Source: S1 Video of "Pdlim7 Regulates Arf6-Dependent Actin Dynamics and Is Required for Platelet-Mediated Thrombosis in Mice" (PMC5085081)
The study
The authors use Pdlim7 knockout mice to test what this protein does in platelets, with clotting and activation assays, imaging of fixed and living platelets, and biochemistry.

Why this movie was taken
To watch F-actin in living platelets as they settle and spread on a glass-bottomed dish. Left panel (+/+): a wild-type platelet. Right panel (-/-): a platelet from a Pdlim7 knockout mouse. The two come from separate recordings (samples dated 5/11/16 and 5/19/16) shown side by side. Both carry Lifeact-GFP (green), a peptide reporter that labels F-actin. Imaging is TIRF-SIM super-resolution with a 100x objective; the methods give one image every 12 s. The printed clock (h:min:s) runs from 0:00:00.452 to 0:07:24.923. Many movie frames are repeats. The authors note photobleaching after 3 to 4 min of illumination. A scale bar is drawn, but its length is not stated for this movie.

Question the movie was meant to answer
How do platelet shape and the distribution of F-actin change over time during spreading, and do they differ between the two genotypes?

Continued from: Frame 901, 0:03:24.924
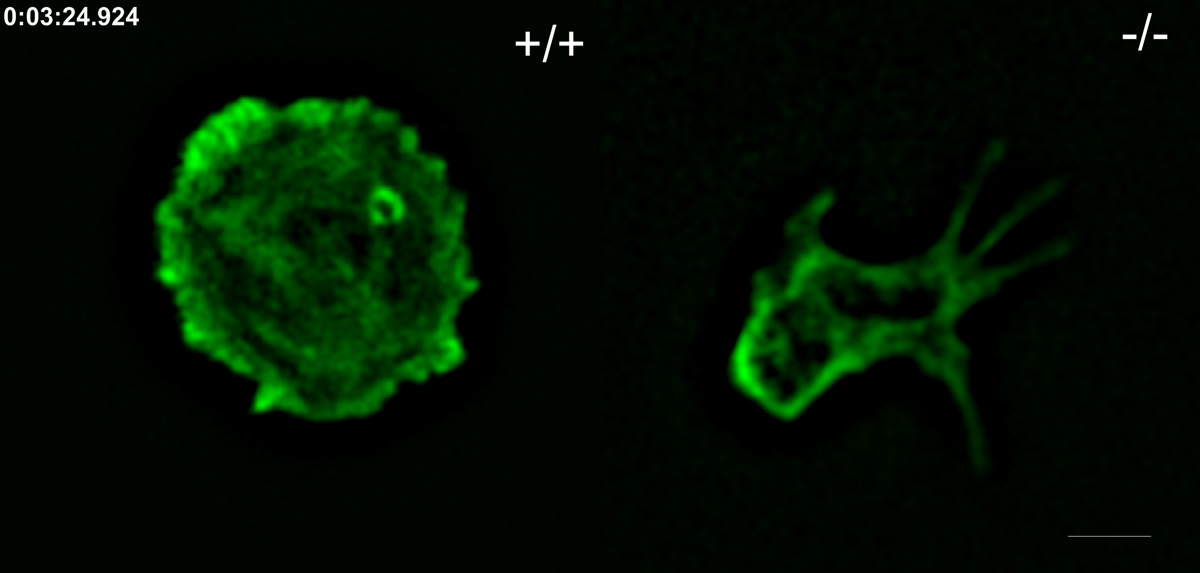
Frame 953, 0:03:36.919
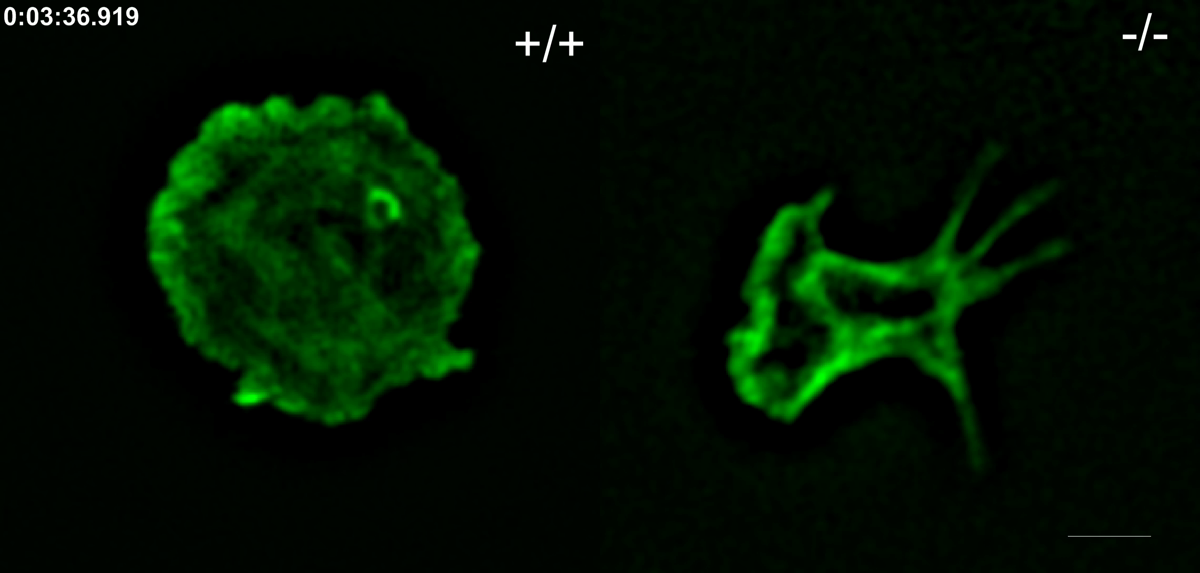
The knockout platelet extends its sheet toward the arm whose margin had drawn in. In 12 s that margin pushes out until one F-actin-rich front runs from the arm's tip to the former wedge corner, leaving only a short spike. The recent retraction was therefore temporary, and renewed branched-actin filling between anchored ends is the likeliest cause. The existing lobe becomes less smooth and its rim less dense as the front widens, so actin may be shifting along the edge. Behind it, an actin-poor zone persists, and F-actin outlines the concave sides of the body, perhaps as cables under tension between adhesions. The opposite filopodia remain unfilled, so spreading is still one-sided.

The wild-type platelet keeps reworking its edge, with only slight outward growth along one side: its dense shoulder resolves into blunt scallops, the flank spike is absorbed, and one corner sharpens into a projection. The small ring stays in place but becomes a strong arc with a faint remainder, so its closure was brief; uneven actin turnover around a nodule or membrane pocket would fit.

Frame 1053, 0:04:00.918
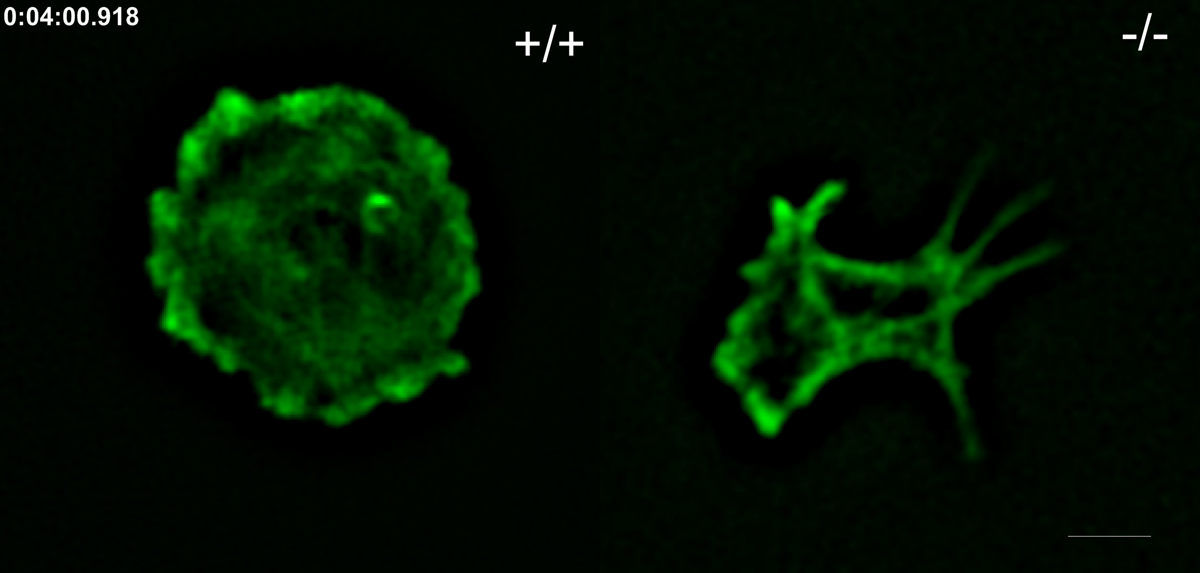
The knockout platelet loses part of the front it had just gained, so its sheet still advances and collapses without settling. By 228 s the margin near one arm has drawn in, leaving that arm as a dense spike, while the lobe beside the former wedge bulges outward around an actin-poor core. By 240 s a second projection makes the arm end forked, and the lobe has become jagged with a dense corner. Retraction or folding between anchored points, outpacing branched-actin filling, would fit. The opposite filopodia stay unfilled.

The wild-type platelet recycles its edge while still creeping outward: its outline is about 4% larger than at 216 s and about 15% larger than when the second series began. Its scallops separate into blunt, dense lobes by 228 s; some gaps then fill while a notch opens along one flank, so protrusion still slightly outweighs retraction. Actin-poor zones widen just inside parts of the rim, perhaps because the network there disassembles or lifts. The ring's arc shrinks to a dense cap over a faint remainder, so its actin turns over unevenly, and the whole structure lies a little nearer the cell centre than before.

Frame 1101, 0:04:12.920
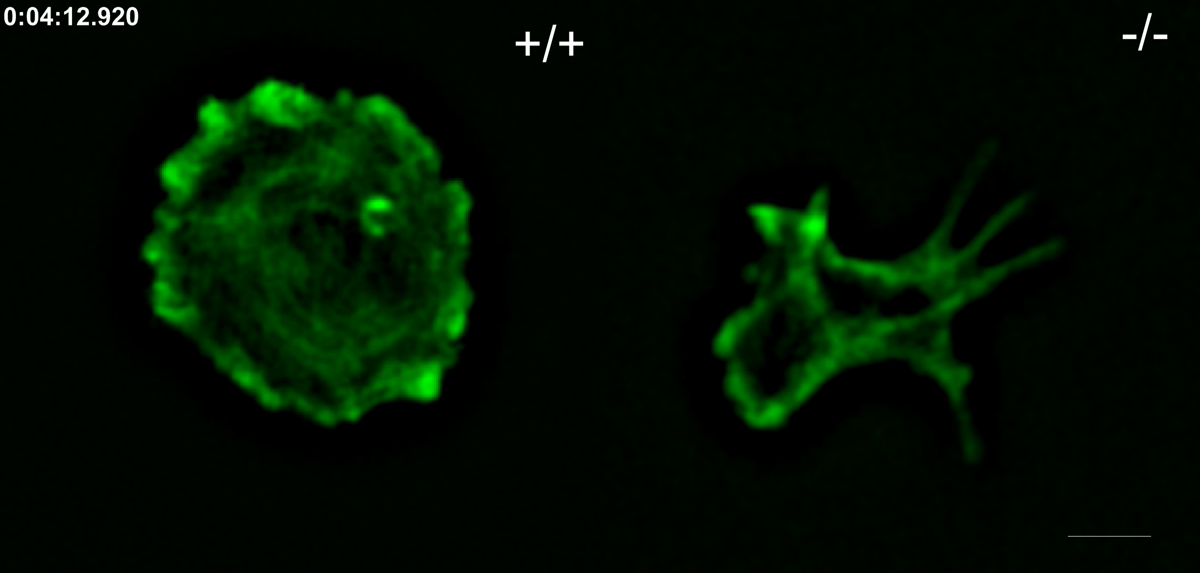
The wild-type platelet is organising its interior while its edge keeps turning over. Fine F-actin strands now curve more clearly around the actin-poor centre, perhaps an early circumferential network that myosin could tension, though no thick stress fibres are resolved and myosin is unlabelled. The rim breaks further into dense lobes, with a new notch along one flank, while the earlier flank notch evens out and a protruding tip draws back into a dense corner. Protrusion and retraction are now balanced, with no further gain in area. The ring's faint remainder strengthens again into a hook beneath its cap, supporting repeated actin turnover within one lasting structure.

The knockout platelet splits its front. The margin between the forked arm and the lobe draws inward, and the fork's tips splay apart as dense spikes. The lobe loses its jagged corner and rounds into an F-actin rim around an actin-poor core, so local smoothing continues even as the shared sheet fails, probably by retraction or lifting. The opposite filopodia remain unfilled, although one gains a small bump on its shaft.

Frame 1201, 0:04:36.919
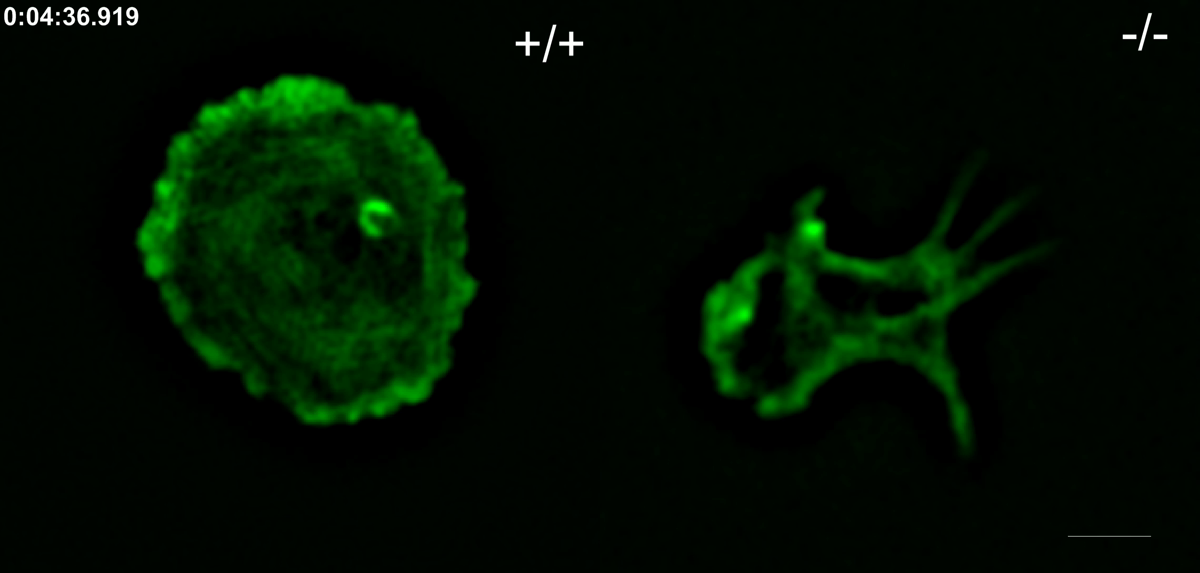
The knockout platelet rejoins its split front, but as a narrow band rather than a filled sheet. By 264 s the outer tip of the fork has curled into a dense hook; by 276 s an F-actin arc links the arm to the lobe, thickest at mid-arc, around an enlarged actin-poor space. The split was therefore reversible. Branched actin may have bridged the gap, but a hook folding down onto the lobe would also fit, and the space may be lifted membrane. A small break opens at the lobe's far corner, while the dense focus at the inner spike's base persists. Opposite, the filopodial bump disappears and the shafts stay unfilled.

The wild-type platelet smooths its rim. Separate lobes merge by 264 s, closing the flank notch and spreading the dense corner, then the edge becomes finely scalloped, consistent with more even protrusion. The ring rebuilds into a nearly closed C, so its actin is renewed within one structure that has now lasted about 84 s. In other Lifeact-GFP mouse platelets, nodules last a median of 22 s (PMC4458878), so a single typical nodule is becoming less likely. Fine curved strands persist, without clear stress fibres.

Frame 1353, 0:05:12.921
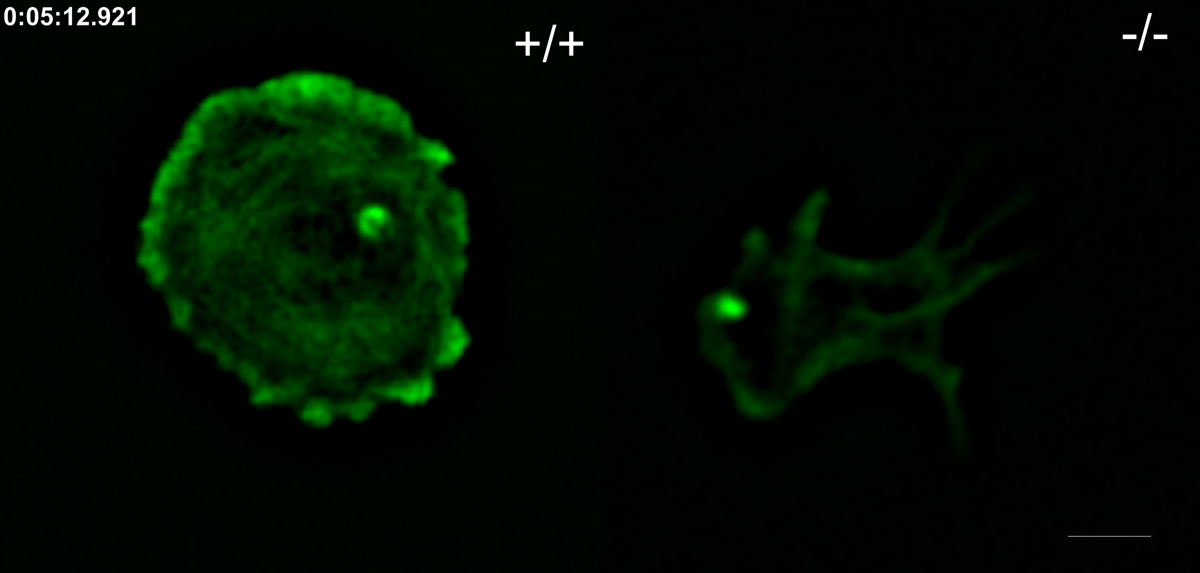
The knockout platelet again loses the actin bridge across its front, while F-actin concentrates in one focus. By 288 s the arc has thinned into a beaded band and the break at the lobe's far corner has closed. The focus at the inner spike's base has dispersed, and a new one has appeared inside the arc. That focus strengthens as the band gives way, leaving a gap beside a short, blunt stub by 312 s. Retraction or folding could gather actin there, and a new nodule is also possible. The rest of the cell dims together with the background, mainly because the bright focus now sets the display level, so general actin loss cannot be inferred. The opposite filopodia remain unfilled but in place relative to the body, so adhesion seems to outlast sheet formation.

The wild-type platelet keeps its area while protrusion shifts around the rim. A dense corner becomes a blunt lobe by 300 s, then merges into a smooth edge; the opposite flank breaks into spikes and notches. An actin-poor zone crossed by fine strands opens behind the lobe, then largely refills, so this inner network is also turning over. The ring compacts around a smaller core.

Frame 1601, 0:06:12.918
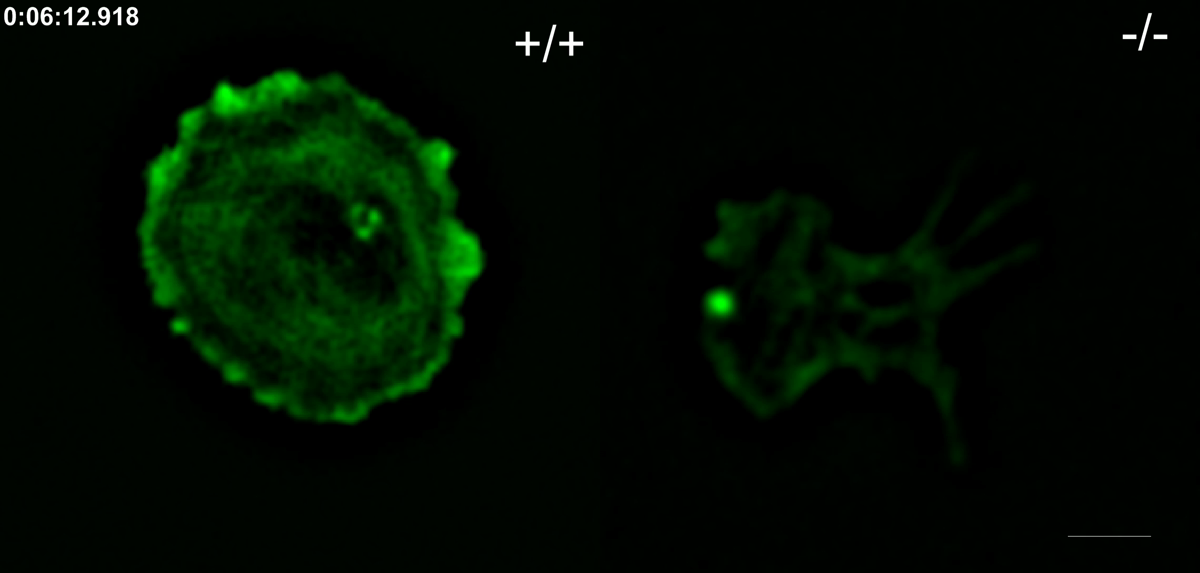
The wild-type platelet is building a clearer circumferential F-actin network while its edge keeps cycling. From about 336 s, curved strands gather into a broad band around a darker, better-defined actin-poor centre, with a thin actin-poor zone separating band from rim by 372 s. This supports the earlier suggestion of an early contractile network, although myosin is unlabelled and no thick stress fibres are resolved. The rim smooths by 348 s, then becomes scalloped again, and one flank pushes out a dense lobe. The ring closes around its core at 348 s, then breaks into small foci by 372 s, perhaps as a nodule cluster or actin coat disassembles.

The knockout platelet refills sheet between its stub and inner spike: they merge into a rounded lobe by 348 s, which broadens by 360 s, then turns jagged and notched. Branched-actin filling probably resumed between these projections. The neighbouring focus persists, becoming rounder and more peripheral, so it is a longer-lived actin structure or fold. The opposite filopodia remain unfilled.

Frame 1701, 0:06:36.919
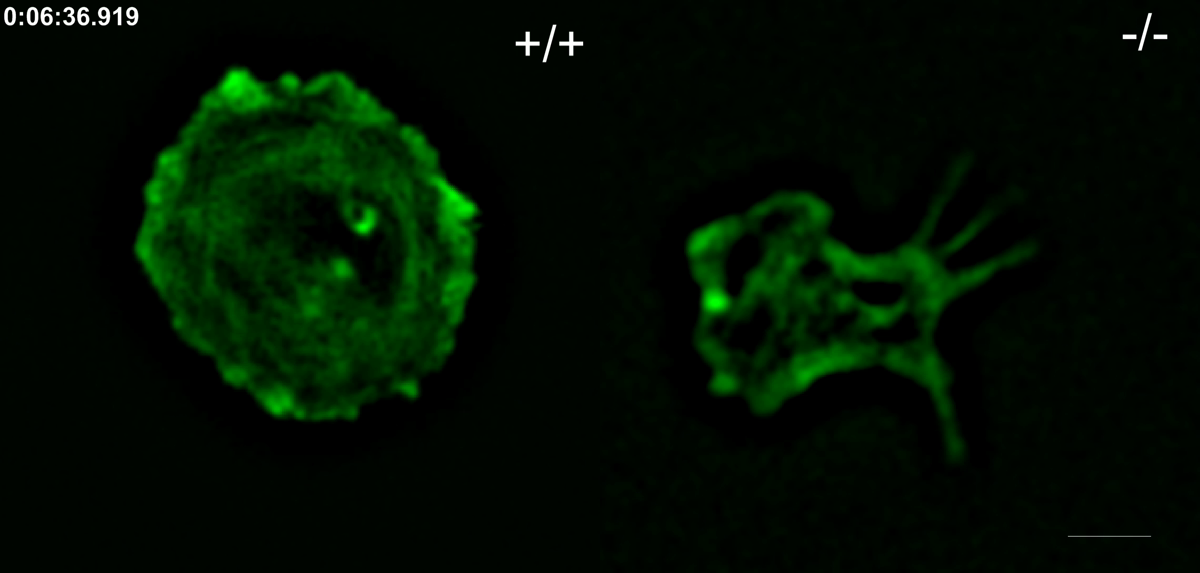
The knockout platelet disperses part of its dense actin focus while closing its front. By 384 s the jagged lobe has smoothed and joined the focus, which flattens into the margin, making one continuous edge. By 396 s the focus has shrunk, and the rim encloses two actin-poor spaces, so the front is again more a frame than a filled sheet, through uneven actin filling or membrane lifting. The whole cell and background noise brighten together, so display scaling, not sudden polymerisation, explains the apparent gain. The opposite filopodia remain unfilled.

The wild-type platelet rebuilds its ring into a C, so the earlier break-up was another turnover step, not final disassembly. A second focus, possibly a nodule, appears beside the actin-poor centre and persists for both images. Curved strands remain without clear stress fibres. The rim smooths along one side by 384 s, then notches, while the opposite flank's dense lobe gives way to pointed projections at nearly constant area.

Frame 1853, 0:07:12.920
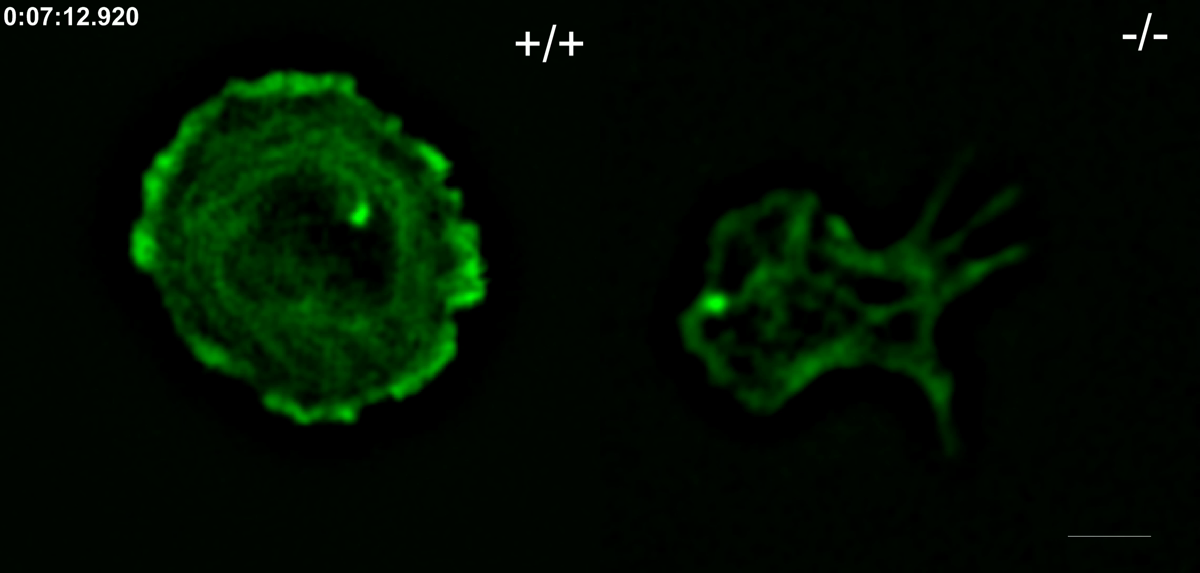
The wild-type platelet is consolidating its circumferential F-actin network while the rim keeps cycling. Curved strands now surround a broader actin-poor centre. This strengthens the case for an organised, perhaps contractile network, though no thick stress fibres are resolved and myosin is unlabelled. The flank's pointed projections merge into a dense lobe by 408 s, flatten into smooth rim by 420 s, then give way to a ragged lobe beside a notch, so protrusion and retraction still balance. The ring shrinks from a C to a compact hook. It now lies nearer the cell centre, having moved from about 0.55 of the cell radius at 204 s to under 0.4, so it may be carried by inward actin flow, although uneven outgrowth of the rim could contribute. The second focus fades away, showing again that these possible nodules differ in lifetime.

The knockout platelet shifts its front instead of enlarging it. The margin beside the focus thickens at 408 s, then thins and draws in on one side as the other bulges outward by 432 s. The focus stays put at the indentation between them, perhaps as an anchored actin structure or fold. Behind it, F-actin thins into a mesh, and a gap opens between the upper lobe and the body. The opposite filopodia remain unfilled.

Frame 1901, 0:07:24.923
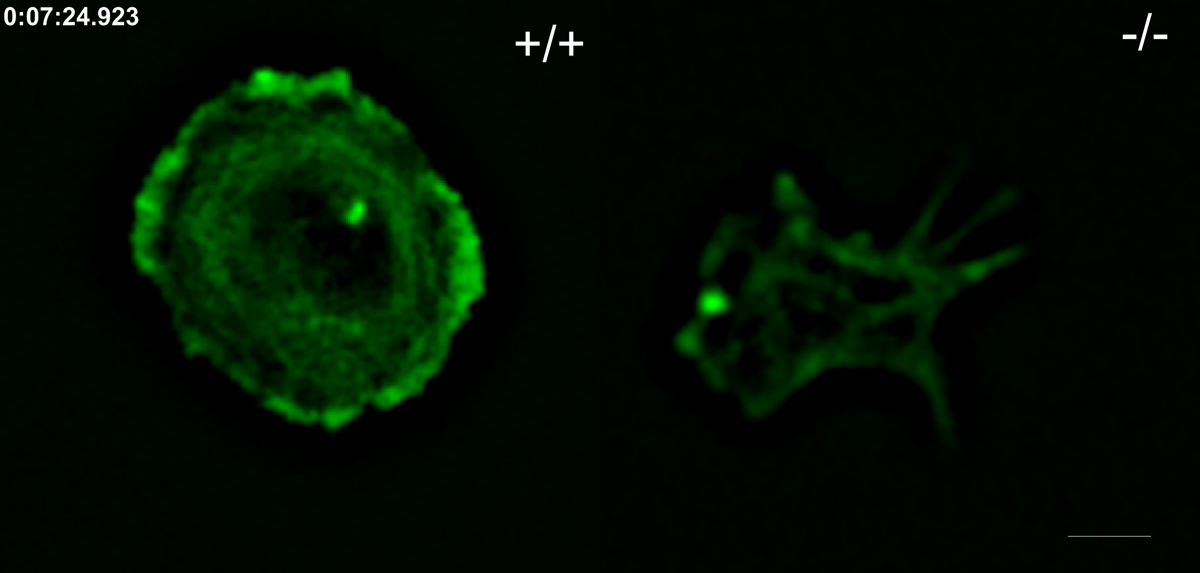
The knockout platelet loses its rounded front again as the recording ends, so its sheet never stabilises. The upper lobe's rim thins and draws in, leaving a blunt, F-actin-rich spike, while the bulge beside the persistent focus narrows to a dense point. Retraction around better-anchored points would fit, though lifting from the TIRF field could contribute. The gap between upper lobe and body closes. The focus stays put and stands out as the rest dims, partly through bleaching or display scaling. The opposite filopodia remain unfilled.

The wild-type platelet repairs its edge instead: within 12 s the ragged lobe and notch become one smooth, F-actin-rich rim, while another stretch dips between two dense corners. Circumferential strands persist without clear stress fibres, and the hook compacts into a short bar.

Both cells therefore keep remodelling actin, but only the wild type sustains all-round spreading. This is consistent with Pdlim7 supporting sheet stability or coordinated protrusion, but one cell per genotype with unknown contact times cannot prove it.

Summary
Platelets spread by remodelling actin against adhesions: bundles extend filopodia, and a probably Arp2/3-branched network fills between them as sheet. The wild-type platelet starts with a partial sheet and several filopodia. It fills most gaps by 1:36, engulfs its last prominent filopodium by 2:00, and roughly doubles its area by then. After the recording join at about 2:24 it creeps out by another 15% until 4:00, then holds within about 3%, while rim lobes, spikes and notches form and disappear within 12-24 s. Inside, F-actin foci come and go. Curved strands, traceable from about 4:00, become a clearer circumferential band around an actin-poor centre from about 5:36.

The knockout platelet starts compact and elaborates filopodia. Its first local sheet appears by 2:00, its front gains area sharply at 3:00, and a continuous front forms by 3:12-3:36. That front then repeatedly splits and refills, and is jagged again at 7:24, while the opposite filopodia stay unfilled. Body and filopodia shift slowly together toward the sheet end. A gap of unknown length at about 2:24 prevents rates across it.

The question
The movie answers the first part clearly for these two cells. The wild-type platelet goes from spiky to rounded, and its F-actin moves from scattered foci to a continuous rim plus circumferential band (0:00, 2:24, 3:24, 7:24). The knockout goes from compact with filopodia to a narrow, one-sided sheet, with F-actin in patchy margins, strands and one focus (same frames, plus 4:36).

It answers the genotype part only partly. The knockout ends at about half the wild type's area, and the paper's second video, another pair of cells, shows the same ratio and the same one-sided sheet. However, in both videos the knockout already starts at little more than a third of the wild type's area, so starting stage may explain part of the gap; shape and sheet stability separate the cells better. Knockout sheets at 3:00-3:36 argue against a complete block. Two cells per genotype with unknown contact times cannot prove cause. The display level changes from image to image in the knockout panel, so brightness changes over time do not measure F-actin.

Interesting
1. A small F-actin ring beside the wild-type centre appears at 3:12, then opens, breaks up and rebuilds, ending as a bar. It lasts over 4 min, against a median of 22 s for nodules in other mouse platelets (PMC4458878), and ends nearer the cell centre (from about 0.55 to under 0.4 of the cell radius). It could be an unusually stable nodule cluster, or actin around a fusing granule or membrane pocket, perhaps carried by inward flow. The cycling and long life are well supported; identity and flow are not. Test: image Lifeact with Arp2/3, membrane and granule-release markers.

2. The knockout is polarised: its sheet advances at one end while opposite filopodia persist, and body and filopodia shift together toward the sheet. This could be pulling or sliding, but the shift is slow and nearly steady and no fixed landmark is visible, so stage drift is equally possible. Test: fiducial beads, traction force imaging and integrin labelling in many cells.

3. The wild-type circumferential band becomes separated from the rim by an actin-poor zone, beginning near 4:00 and strong at 7:24, when the band reaches about 0.7 of the rim's signal and the zone about 0.5. This may separate a contractile network from a protrusive one. The pattern is clear; its contractility is a guess. Test: image myosin IIA and add blebbistatin.

